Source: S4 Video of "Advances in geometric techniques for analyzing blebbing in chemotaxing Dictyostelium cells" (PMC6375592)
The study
The authors film starved Dictyostelium discoideum cells crawling under a slab of agarose towards a source of cAMP, and develop software that turns the cell outline into a mathematical curve, so that area and edge curvature can be measured frame by frame.

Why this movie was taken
It is one of the example recordings fed into the outline software. A wild-type (Ax2) cell expresses LifeAct-GFP, which labels F-actin, including the cortex at the cell edge; brighter grey means more label. The gel is 0.7% agarose without RITC-dextran, so there is a single GFP channel and the membrane is not marked separately. Spinning-disc confocal, one panel, one frame every 0.8 s, 0 to 29.6 s on the printed clock. Scale bar 10 µm. The text does not say which side of the frame the cAMP source is on.

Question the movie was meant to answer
How do the cell's outline and its F-actin label change from frame to frame as it moves under the gel, and where along the edge do changes happen?

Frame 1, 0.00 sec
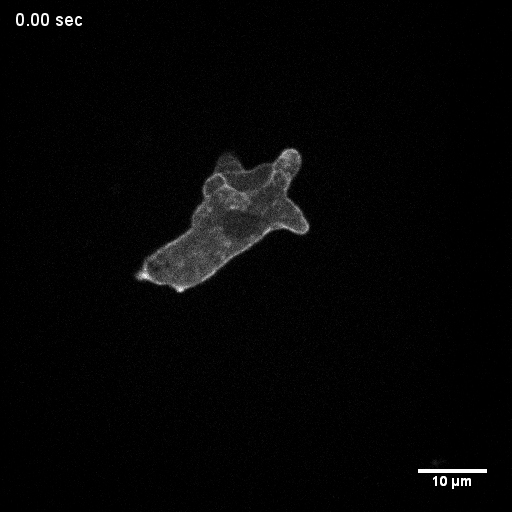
This starved Dictyostelium cell pushes itself under the gel with two kinds of protrusion. In pseudopods, actin polymerisation drives the membrane forward. In blebs, myosin-II-driven pressure tears the membrane off the cortex, cytosol fills the gap within about a second, and a new cortex then assembles under the bare membrane while the abandoned one, the "actin scar", is dismantled. Stiff overlays are known to favour blebbing. LifeAct-GFP shows where F-actin is, but not the membrane itself, so a fresh bleb should appear as dim cytosol bulging beyond a bright arc.

The cell is already polarised, about 30 µm long, with smooth, cortex-lined flanks. Its narrower end carries two F-actin-rich points, probably adhesions or retraction fibres of the rear, and the opposite end branches into several lobes, so that is probably the front. There, F-actin arcs cross inside the outline and separate rounded compartments, as expected if blebs have recently formed one beyond another. One lobe is dim and lacks a bright rim, so it may be a new bleb whose cortex has not rebuilt, or a lobe partly out of focus. The pointed side lobe has a continuous cortex and could be a pseudopod or an older bleb. The dark area mid-cell is probably the nucleus or a vacuole. Later frames must show which arcs fade.

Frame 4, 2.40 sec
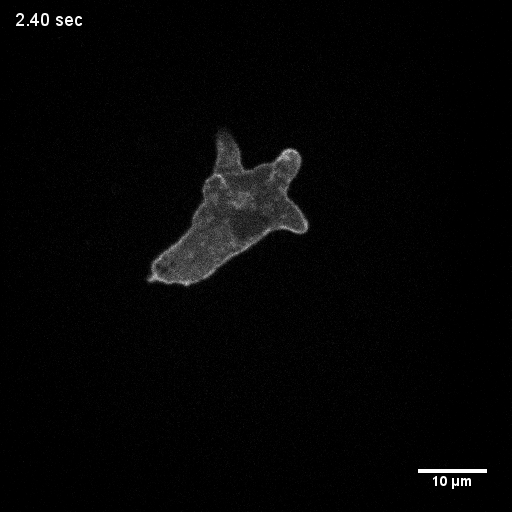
The front now advances mainly through one lobe, while the rear lets go and follows. The dim lobe lengthens by about 3 µm in 2.4 s, in every frame and slightly slower each time. That is fast for a purely actin-driven pseudopod, but more gradual than a bleb that inflates within one frame. F-actin lines its flanks while the tip stays faint and rimless, so pressure may be pushing a weakly supported tip as cortex forms behind it; a tip tilted out of the focal plane would look similar.

Beside it, the curved F-actin band behind the dark frontal compartment breaks up and largely disappears, while the outer rim persists. This supports a recent bleb whose actin scar is being dismantled. Arcs at the base of the neighbouring lobe also weaken; that lobe and the pointed side lobe hardly advance.

The rear moves forward about 1.3 µm and its F-actin-rich points shrink and dim, probably as adhesions release under myosin-II contraction, which fits the assigned polarity.

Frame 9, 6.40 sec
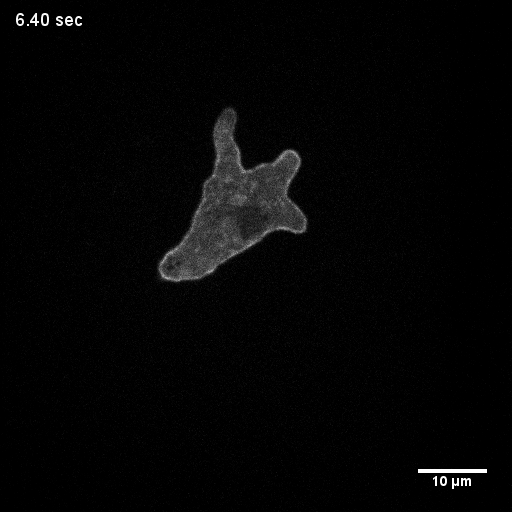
The leading lobe stops growing as F-actin closes around its tip. Its extension slows gradually, from about 1 to 0.6 µm per frame, until 5.60 s, then almost stalls, about 3 µm further out. Its flanks are lined throughout, while the tip stays faint until a thin rim appears around it by 6.40 s, just as growth ends. This fits pressure pushing out a weakly supported tip until a new cortex resists it, although a tip settling into the focal plane could also make the rim appear.

Behind the front, the cell finishes clearing its old cortex. The arcs inside the neighbouring lobe fade to traces by about 4.80 s, and the bright arc capping the small shoulder bulge fades as that bulge merges into the flank. The once-dark frontal compartment now nearly matches the surrounding cytoplasm, which probably means cytosol and organelles have mixed into former bleb space.

The rear advances about 1.5 µm and its last F-actin-rich point thins and disappears, leaving a rounded, cortex-lined tail, consistent with release of a final attachment. The two side lobes stay nearly in place.

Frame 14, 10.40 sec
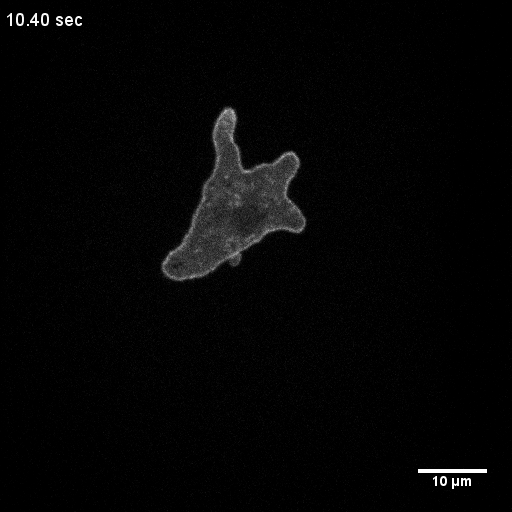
The cell stalls at its front and then pushes out what is probably a small bleb on its flank, on the side below the dark mid-cell area. Nothing protrudes there at 8.00 s. A bare trace of signal lies outside the flank at 8.80 s, a faint nub is clear at 9.60 s and it reaches just over 1 µm by 10.40 s. The F-actin line of the old flank still crosses its base, with weaker label beyond it, as expected when membrane peels off the cortex and cytosol flows through. A small actin-driven protrusion, or one entering the focal plane, is less likely but not excluded. If it is a bleb, its rim should brighten and the line at its base should fade.

The leading lobe holds its length while its tip gains F-actin, which supports a new cortex now resisting pressure there. The rear slows, advancing only about 0.5 µm in 4 s, and the side lobes barely move. With the front resisting, contractile pressure may have found a locally weak membrane–cortex attachment on the flank.

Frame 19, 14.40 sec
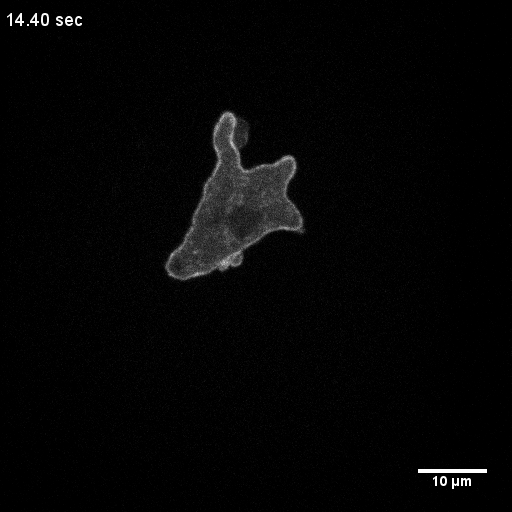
The cell now opens a clear bleb on the side of the leading lobe, facing its neighbour, while most of the remaining outline draws in slightly. A trace of signal appears outside that flank at 13.60 s, and by 14.40 s a dim pocket about 4–5 µm long and 2 µm wide lies beyond a bright, continuous F-actin line. This is the expected picture of cytosol filling the gap after membrane leaves its cortex; its faint edge suggests a new cortex has barely begun. The site is a concave stretch, where in other Dictyostelium work membrane tension helps pull membrane off the cortex (PMC5532237).

The lobe tip and its neighbour retreat about 0.6–0.7 µm, the pointed side lobe less, and the rear creeps forward, so contraction probably raises the pressure. A tiny, dim spur also appears at the pointed lobe's tip from 12.80 s; it is too small to tell a bleb from an actin-driven spike.

The small flank nub gains an F-actin rim by about 12 s and nearly stops growing, supporting a bleb, but the line at its base has not clearly faded. A smaller F-actin-rich bump joins it on the rearward side from about 12.80 s.

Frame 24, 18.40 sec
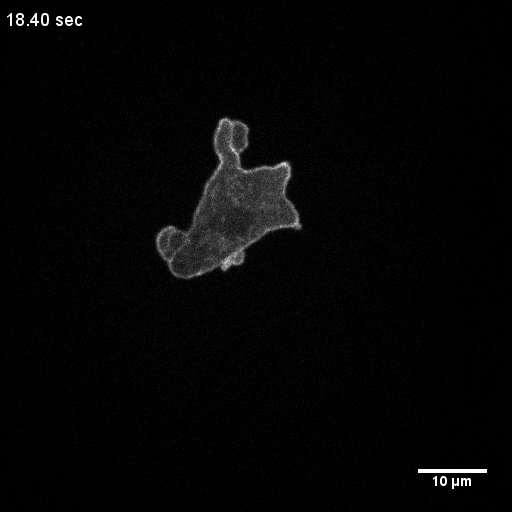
The cell now blebs near its rear, making two blebs in quick succession. A trace of signal lies outside a slightly concave stretch of flank just ahead of the tail at 16.00 s. By 16.80 s a rounded bulge about 2 µm deep has a thin F-actin rim, and a dimmer pocket already lies beyond it. That pocket gains a faint rim by 17.60 s and a bright one by 18.40 s, leaving stacked arcs reaching about 4 µm from the old flank, whose own F-actin line is already fading. Probably the first bleb's young cortex was too weakly attached to hold its membrane, so pressure peeled it off again.

The bleb beside the leading lobe confirms the earlier reading: its rim appears by 15.20 s and strengthens without further growth, while the old cortex at its base persists.

The leading lobe and its neighbour retract nearly 1 µm, while the tail creeps forward about 0.5 µm, consistent with cell-wide contraction. Protrusion at both ends weakens my front–rear assignment; polarity may be loosening.

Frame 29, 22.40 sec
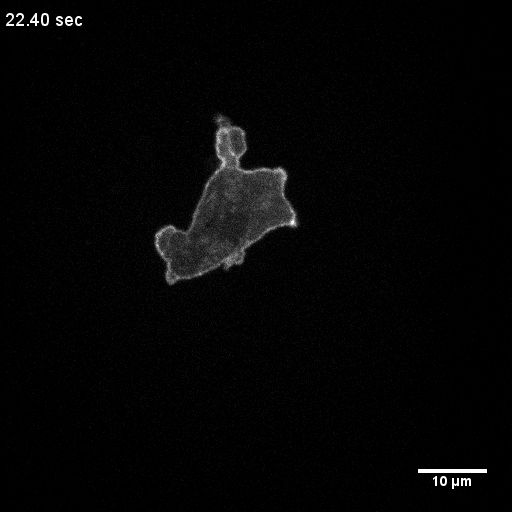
The cell keeps blebbing at both ends, now with smaller bulges, while it takes down old cortex near the tail. The stacked rear blebs stop growing: the F-actin line of the original flank is nearly gone by 20 s and lost by about 21 s, while the arc of the first bleb dims but still crosses the bulge at 22.40 s and the outer rim stays bright. The first bleb is thus continuous with the cell body again, as expected when abandoned cortex is disassembled, and the younger scar beyond it is slower to go.

A faint nub appears at the tail corner at 20.00 s and gains an F-actin rim within one or two frames. Another emerges clearly from the leading lobe's tip at 20.80 s, beyond a persisting cortex, and turns irregular and faint by 22.40 s. It is probably a small bleb, perhaps leaving the focal plane.

Meanwhile the leading lobe shortens by about 1 µm, the other lobes draw in slightly, and F-actin concentrates at the pointed lobe's tip, consistent with contraction. The scar beside the leading lobe persists, so scar clearance differs locally.

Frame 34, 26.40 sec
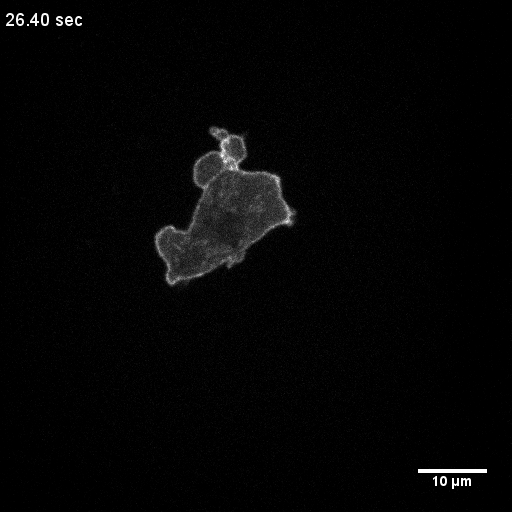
The cell opens its clearest bleb yet, at the concave corner where the leading lobe's neck meets the flank. Only a bare trace of signal lies outside that corner at 22.40 s. By 23.20 s a dim, rimless dome about 4 µm across and 3.5 µm deep sits beyond an unbroken F-actin line, almost at its final depth, so most of the inflation takes about one frame or less, too fast for actin-driven growth. A faint rim forms by 24.00 s, strengthens by 24.80 s and expansion stops, while the old cortex still crosses the base, starting to weaken. A concave site again fits membrane tension assisting detachment.

Meanwhile the leading lobe retracts about 1 µm and its original core and neck narrow into bright F-actin clumps, probably cortex crumpling under contraction. The other frontal lobes also draw in, and the pointed one sprouts a small spike from its F-actin-rich tip at 23.20 s, while the tail stays put. This shrinkage may supply pressure for the bleb.

The lobe-tip bleb regains a rim and persists as a beaded protrusion, so it did not leave focus permanently. The F-actin line at the flank nub's base is lost by about 24.80 s, late scar clearance some 15 s after the nub rose.

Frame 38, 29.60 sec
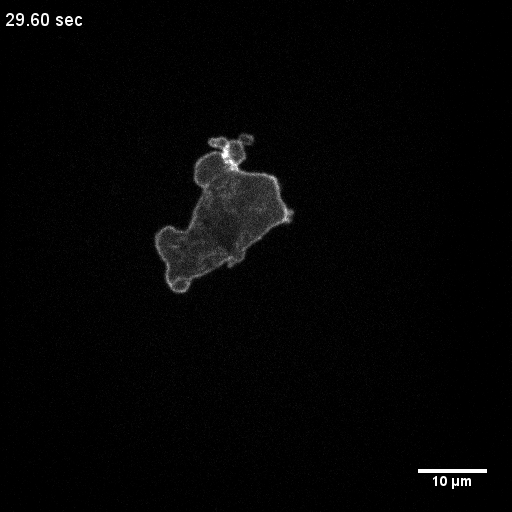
The cell ends the recording still blebbing at both ends as its former leading lobe contracts. At the tail corner, where a trace of signal already lay outside the edge at 26.40 s, a dim bulge about 3 µm wide and 2 µm deep appears by 27.20 s beyond an unbroken F-actin line. Its rim strengthens by 28.00 s and growth stops, so this is a convincing bleb halted by new cortex; the scar still crosses its base at 29.60 s.

A second, smaller nub, only a trace at 26.40 s, is clear at the leading lobe's tip by 27.20 s and gains a thin rim, probably another bleb. The lobe itself narrows and its end retreats by about 0.6 µm while F-actin in its neck condenses and brightens, consistent with local contraction that could supply pressure for the nub.

At the large concave-corner bleb, the old cortex keeps fading unevenly: near the neck it is almost gone by 29.60 s, about 6 s after detachment, while at the far end roughly half its contrast remains. The bleb's interior is probably rejoining the main cytoplasm from the neck side. The cell body barely moves: blebbing here reshapes the edge without producing net advance.

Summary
The cell advances by two means: F-actin assembly at its edge, and myosin-II contraction, which pressurises the cytoplasm so that membrane can peel off the cortex as a bleb. A bleb stops when new cortex forms beneath its membrane, and the abandoned cortex is then dismantled. Neither myosin nor pressure is visible here; both are inferred from other work.

From 0 to about 6.4 s the cell behaved as polarised: one lobe lengthened by about 6 µm, old frontal arcs cleared, the rear lost its F-actin-rich points and followed, and the cell's centre moved about 2 µm forward. Then the lobe's tip gained a rim and stalled. From about 9 s small protrusions, probably blebs, appeared on the flank, followed by clear blebs beside the lobe (14.4 s), near the rear (16–18.4 s), at the lobe's concave neck (23.2 s) and at the tail corner (27.2 s). Meanwhile the frontal lobes retracted and the main lobe's neck condensed into bright F-actin. From 14 s to the end the centre of the outline slid about 2 µm back, because the front drew in while rear blebs were kept; there was no net advance.

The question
The movie answers this partly. Where change occurs is clear: early growth is confined to one frontal lobe (0–6.4 s), and later changes are local bulges at both ends and on one flank. The label sequence is also clear in the best blebs (14.4–15.2, 16.8–18.4, 23.2–24.8 and 27.2–28.0 s): a dim pocket beyond an apparently intact F-actin line, then a rim within about 1–2 frames, then arrest. Similar cells under agarose have shown small cortex gaps at nucleation sites (PMC9037949), which this view may miss. Three blebs opened at concave stretches (beside the lobe, at its neck and, mildly concave, near the rear), but others arose on a straight flank, at the lobe tip and at the tail corner, so curvature alone does not predict the site. Several blebs were preceded by a faint trace one frame earlier, probably inflation that began late in that exposure. Without a membrane marker, and with 0.8 s sampling, exact detachment times and the nature of small nubs remain uncertain. Direction relative to cAMP cannot be judged.

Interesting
1. Scar lifetime varies. Old cortex cleared in 4–5 s near the rear. At the concave neck it was only partly gone after about 6 s, fading first on the neck side. It lasted about 15 s at the flank nub and at least 8 s beside the lobe, before that lobe's core crumpled. In other work scar half-life rose from about 4 s to 11 s under compressive load (PMC7007555), so local tension or actin turnover may set it. The difference is fairly certain, the cause is not. Test: measure many scars with membrane and myosin-II markers, and in cofilin- or coronin-impaired cells.

2. The rear bleb formed in two steps, the second beyond the first's thin rim. Young cortex may be too weakly anchored to hold its membrane. Yet the first bleb's arc, once abandoned, was slower to clear than the original flank line. Moderately sure, from one example. Test: faster imaging with a membrane marker and a membrane–cortex linker such as talin.

3. Lobe collapse coincided with blebbing at its neck and tip, and perhaps with loosening polarity, which compressive load also causes in these cells (PMC7007555). Local contraction may supply the pressure, or polarity may simply be changing. Low confidence. Test: image myosin-II with a known cAMP gradient, and inhibit contraction acutely.

